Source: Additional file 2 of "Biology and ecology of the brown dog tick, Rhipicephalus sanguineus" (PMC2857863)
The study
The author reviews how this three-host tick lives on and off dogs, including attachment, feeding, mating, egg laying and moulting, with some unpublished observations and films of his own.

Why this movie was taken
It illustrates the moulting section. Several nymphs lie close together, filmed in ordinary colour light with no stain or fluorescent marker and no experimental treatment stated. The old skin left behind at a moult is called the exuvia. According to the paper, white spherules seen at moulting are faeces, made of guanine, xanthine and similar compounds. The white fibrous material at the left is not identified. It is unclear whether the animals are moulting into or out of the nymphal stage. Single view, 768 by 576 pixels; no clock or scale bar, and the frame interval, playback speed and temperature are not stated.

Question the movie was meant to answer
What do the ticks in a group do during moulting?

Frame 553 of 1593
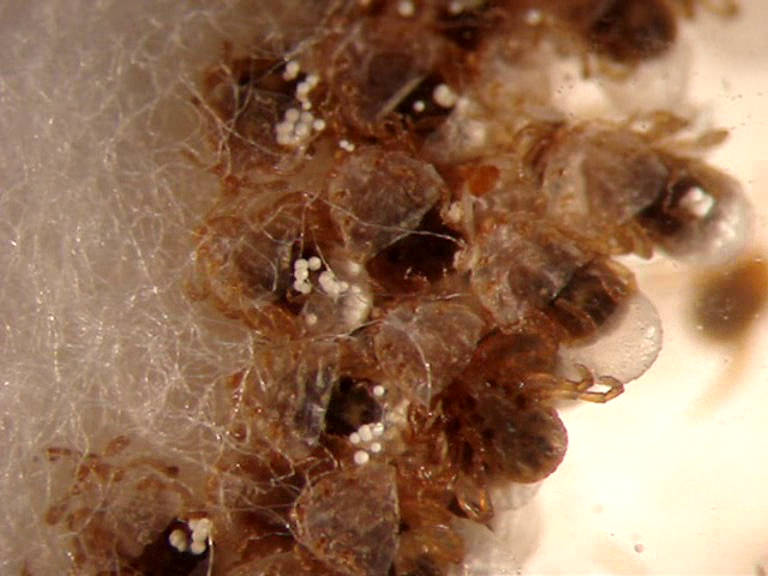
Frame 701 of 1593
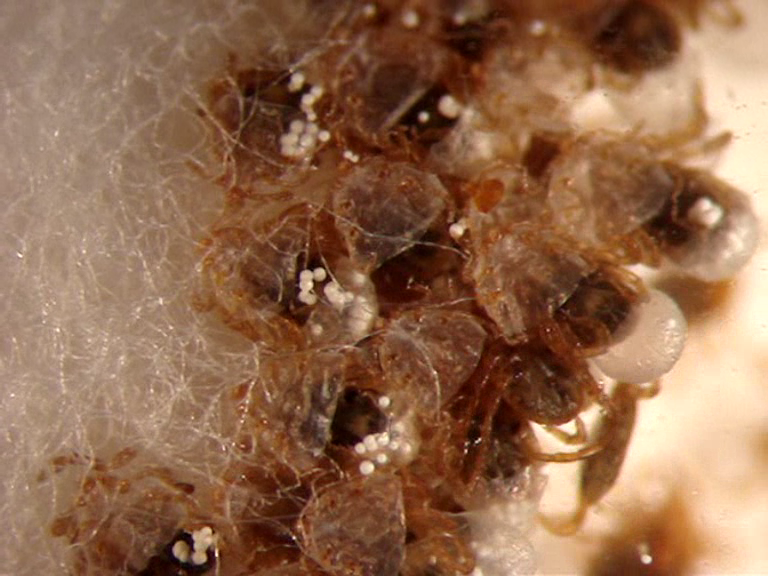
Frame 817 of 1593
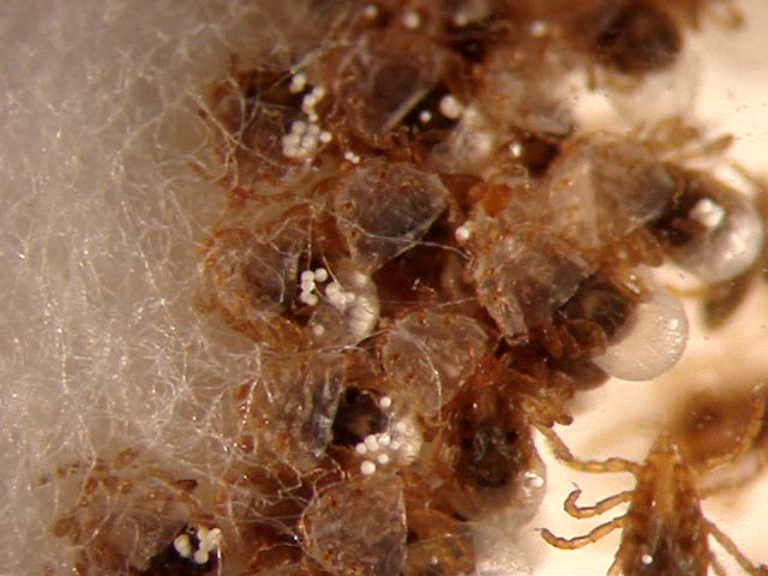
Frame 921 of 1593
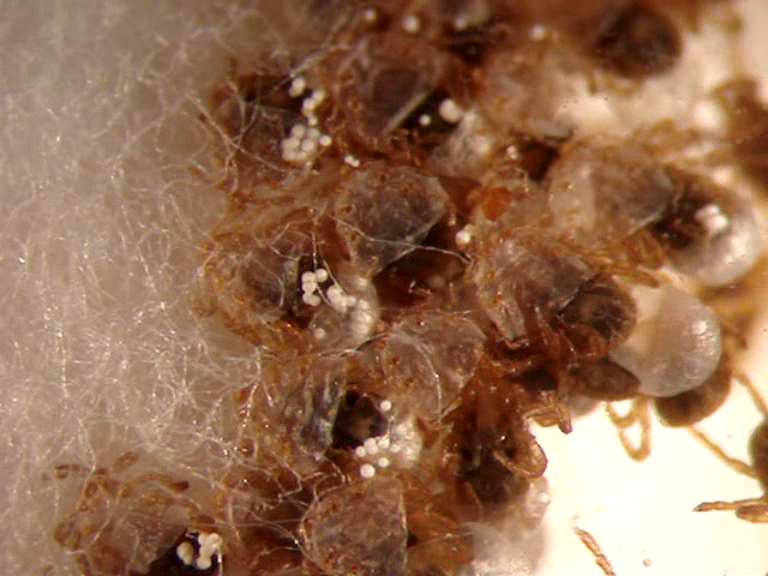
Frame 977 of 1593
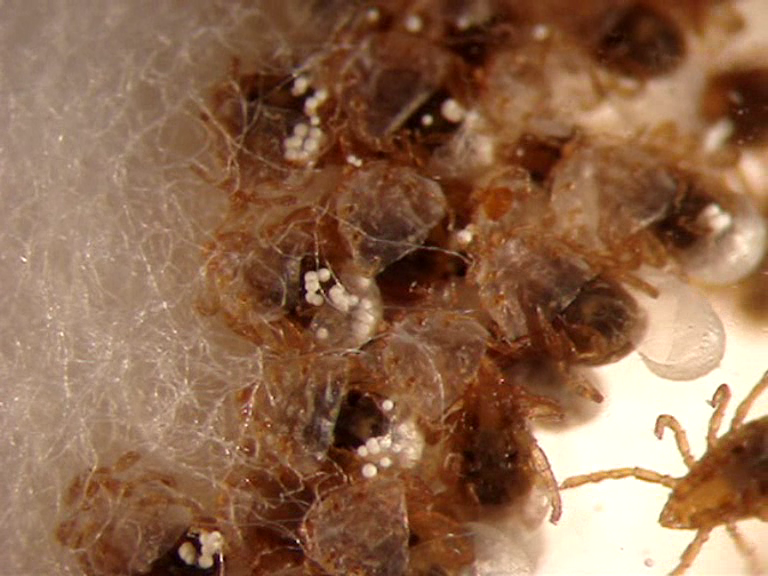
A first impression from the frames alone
A neighbour's passage coincides with removal of the loose rear skin. Seen: the clear rear half of the skin shifts between 592 and 683 while the wedged tick's hooked legs lie at its rim. It then swings clear between 865 and 956 as a newcomer hooks a leg over the wall and squeezes behind it. The ringed, grooved rear inside hardly moves and shows no visible pulsing. Known: arthropods generally leave the old cuticle by their own body pressure and movement. Inference: in a crowd, free ticks may mechanically strip loosened cuticle from others, as an unintended effect of traffic. An already loose skin or hidden pushing by the enclosed tick could look the same.

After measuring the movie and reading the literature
Passing ticks drag off a neighbour's old skin
In one film of a crowd of moulting young brown dog ticks, the clear rear half of one tick's old skin comes off in bursts, and in the two clearest bursts free neighbours are seen at or inside it while the visible rear of the tick inside stays still; the author's caption already says that a neighbour enters another's old skin and somehow stimulates emergence.

No tick here moulted alone, no force was measured, and the timing test failed: ticks lie at the rim in almost every frame and are no more frequent there while the skin moves (0.37 against 0.39, p = 0.55). What follows rests on geometry in one animal.

A newly moulted tick crawling through moulting siblings squeezes through gaps, some of them inside half-open old skins. The question was whether such traffic takes the old skin off a neighbour.

The skin comes off in bursts. With stage drift removed, the clear rear half of the upper tick's skin rests, then jumps: at 115-175, 610-697 and 844-1000. A fourth burst, about 1330-1400, carries it away. Two of the four fall outside the first reader's window.

The enclosed tick behaves differently between bursts. At 613-667 its rear shifts by about 10 px with the skin, so the claim that the inside hardly moves is wrong there; its own effort or a shove from the wedged neighbour would look the same. In 2 of 4 bursts the visible rear stays within 1 px while the skin travels tens of pixels, and a half-pixel pulse would have shown. In the same two bursts a neighbour is seen with a leg round the wall or its body inside the gap. Passive removal of a loose skin is the most likely account of those two: about 70% for the first, 85% for the last. A leg near the upper edge changes posture at 862-907; it may be pushing, so the earlier burst is not settled. The ecdysis film gave no clear period in my tracking, so slow or hidden effort cannot be ruled out.

Of three moulting ticks followed, this one alone was uncovered without coming out. The lower tick, overlain by the same neighbour until about 700, freed its legs and was out by about 1150, as the author's reading would have it. The upper-right tick kept its skin although ticks passed it.

The source paper already makes the main point. This film's caption says a newly moulted nymph enters the exuvia of another, 'somehow stimulating its emergence', and the text calls newly moulted nymphs a mechanical stimulus for ecdysis, unpublished. Figure 7a shows a similar group. What is left is a refinement: in the upper tick the skin went but the animal had not emerged by the last frame, which fits bare stripping better than stimulation. Searches found no other report in ticks. Filming ticks alone and in groups, or nudging half-shed skins with a hair, would decide it.

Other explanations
1. The enclosed tick sheds its own skin by body waves or leg pushes; traffic is incidental. For: the paper describes peristaltic waves and an exuvia slipped off backwards; the body moved 10 px in 610-697; an upper leg changes posture at 862-907. Against: rear still within 1 px in 2 of 4 bursts; still under the front skin at the end. About 25% for 844-1000, 10% for 1330-1400, 50% for 610-697.
2. Contact is a stimulus and the tick then emerges actively (the author's reading). For: the lower tick, overlain by the wedged neighbour to about frame 700, shows free legs from about 730-790 and is out by about 1150. Against: the upper tick had not emerged by 1593. Plausible for the lower tick (n = 1); about 15% for the upper one.
3. Drift, focus or splicing. Drift was large but removed; front skin stays within about 3 px; no repeated frames. Under 3%.
4. The upper tick is dead or stuck and its skin is debris. Its 10 px shift argues weakly against, since a shove could cause it. About 10%; not excluded, and compatible with passive removal.

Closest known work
Nearest, opened: PMC2857863 (source): same film, same entry of a newly moulted nymph into another's exuvia, and a proposed mechanical effect. It reads this as a stimulus for emergence, without measurement. Left as new: in 1 tick, 2 of 4 bursts of skin removal with the visible rear still, and no emergence by the end. Its ref 29 (aggregation speeds nymphal moulting) was not available to read. PMC7445173 (opened, passages): grouped, possibly synchronised moulting in trilobites; no removal of a neighbour's skin in the passages read. PMC10490126 (opened, passages): tick ecdysis neuropeptides; no group effect in the passages read. PMC7548070 (abstract only): trilobites thought to moult in line. PMC9750870 (abstract only): ant adults remove and consume pupal moulting fluid. Six searches found no other report in ticks.

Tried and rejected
Came out against or empty: link of sac steps to rim contact (p = 0.55, contact nearly constant, little power). First contact proxy saturated at 1.0 in every class and was replaced. Chained drift estimate overshot and was replaced by template matching. Ecdysis movie as a peristalsis control: tracked patches showed only 0.2-0.5 px detrended motion without a clear period, so my tracking does not clearly recover the known waves there; an injected pulse served instead. Slow expansion or hidden leg force is not excluded by it. In frames 250-490 noise is higher (0.32-0.35 px), so stillness is not claimed there. Upper-legs patch untrackable at 838-1000; the rear-rim patch at 1300-1420 ranges 6.0 by 5.4 px with match down to 0.67, as the intruding tick crosses it, so the anal-groove patch is used. Upper-right tick: its spherule moved about 8 px by 6-7 px over the film, mainly in 595-694 and 793-991, and its sac stayed on although ticks also passed there: traffic does not always remove the skin.

